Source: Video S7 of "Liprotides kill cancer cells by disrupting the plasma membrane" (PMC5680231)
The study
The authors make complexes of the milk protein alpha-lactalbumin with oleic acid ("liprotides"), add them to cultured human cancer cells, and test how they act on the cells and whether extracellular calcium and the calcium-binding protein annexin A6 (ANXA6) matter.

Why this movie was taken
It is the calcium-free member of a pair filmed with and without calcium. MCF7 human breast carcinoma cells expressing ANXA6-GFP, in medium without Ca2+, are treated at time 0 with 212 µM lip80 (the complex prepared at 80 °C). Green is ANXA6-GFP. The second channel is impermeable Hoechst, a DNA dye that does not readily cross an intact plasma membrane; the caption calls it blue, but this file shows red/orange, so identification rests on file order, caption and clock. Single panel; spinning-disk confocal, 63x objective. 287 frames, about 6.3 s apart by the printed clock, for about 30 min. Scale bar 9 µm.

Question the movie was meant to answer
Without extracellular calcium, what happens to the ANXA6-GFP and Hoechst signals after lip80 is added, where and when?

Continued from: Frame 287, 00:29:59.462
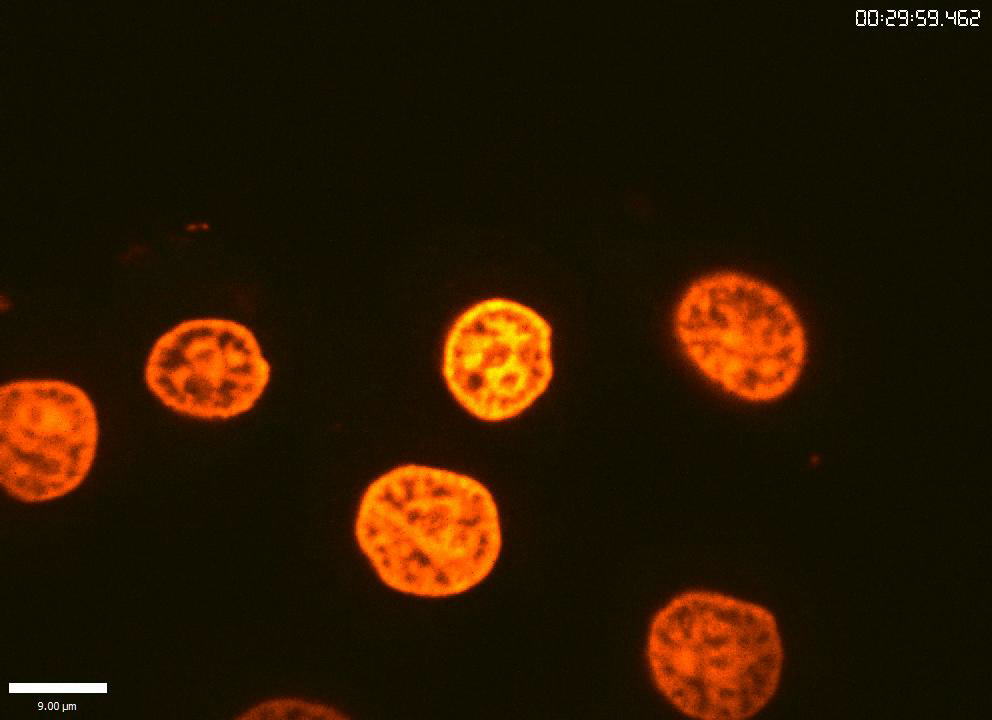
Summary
In these MCF7 cells, ANXA6 stays dissolved in the cytosol unless calcium bridges it to acidic phospholipids, as known from other work; in wounded cells, annexins A4 and A6 are recruited to wound edges and needed for repair [PMC5696365]. Hoechst reports when the plasma membrane lets dye reach DNA. For about 16 minutes after lip80, all three ANXA6-GFP cells kept their annexin. From about 8 to 16 minutes they lost ruffles and bridges and retracted, probably through weakening adhesion or cortex. Over the first 13 minutes weak nuclear Hoechst rose about three- to fourfold in the middle cell and a non-expressing neighbour, suggesting slow dye entry.

The plasma membranes then failed one cell at a time. The brightest cell emptied mostly between 16:07 and 16:19, first at its tip and then along its outer flank. The middle cell rounded up, then lost most annexin between 19:55 and 20:07. The left cell emptied between 21:55 and 22:25. In the last two, annexin haze on one flank marks the probable opening. Hoechst accumulated afterwards over minutes, and non-expressing neighbours' nuclei stained too. By 29:59 seven nuclei were stained and whole, without apoptotic-type fragmentation, and no annexin had returned. Lip80's oleic acid probably weakened the bilayer, but no untreated cells are shown. Recording pauses five times; the first frame after the first four is dim and focus is reset after most, so those jumps are not biology.

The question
The movie answers it clearly for these three cells. ANXA6-GFP stays cytosolic, with no visible rim, patch or cap at the plasma membrane (00:00, 05:46, 13:09). It then leaves each cell abruptly, at about 16:07–16:19, 19:55–20:07 and 21:55–22:25. Strong nuclear Hoechst follows: at 20:01 the first ruptured cell's nucleus is stained while the middle cell is only starting to empty, and by 29:59 all visible nuclei are stained. The onset of dye entry is less clear, because weak traces exist at time 0 and vary with focus. In the paired movie with calcium (Video S6), weak nuclear dye also appears first, but ANXA6-GFP then moves to the plasma membrane and internal membranes between about 22 and 29 minutes, and no expressing cell in that field empties by 30 minutes. This fits a need for external calcium, but it is one field of each, and cells lacking ANXA6 are needed to show that annexin protects. Plain GFP also leaves lip80-treated cells abruptly, one cell at a time (Video S3), so the loss reports lysis rather than something special to annexin.

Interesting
1. Annexin escapes within about half a minute, but DNA stains over minutes; in the left nucleus the rim stains more strongly first and the interior catches up. Peripheral DNA may capture scarce dye, or simply be denser. The order is certain, the mechanism only probable. Varying Hoechst concentration, or adding a fluorescent dextran that does not bind DNA, would separate dye binding from membrane opening.

2. The middle cell rounds up before rupture, and the left cell narrows and smooths. Lost adhesion, contraction or swelling could precede or promote tearing. I am confident of the shape changes, not of causation; the brightest cell retracted but never rounded. Z-stacks for volume, an actin marker, osmotic protectants and an untreated calcium-free control would test this.

3. Annexin-filled balls beside the left cell round up from ragged clumps. One swells slightly, from about 3.1 to 3.6 µm, and vanishes within one step after 20:49; another is gone by 21:43, both before the cell empties. They may be membrane-enclosed fragments that lyse osmotically on their own. I am moderately sure, because focus drifts. A membrane dye, photobleaching to test continuity, and osmotic protectants would help.

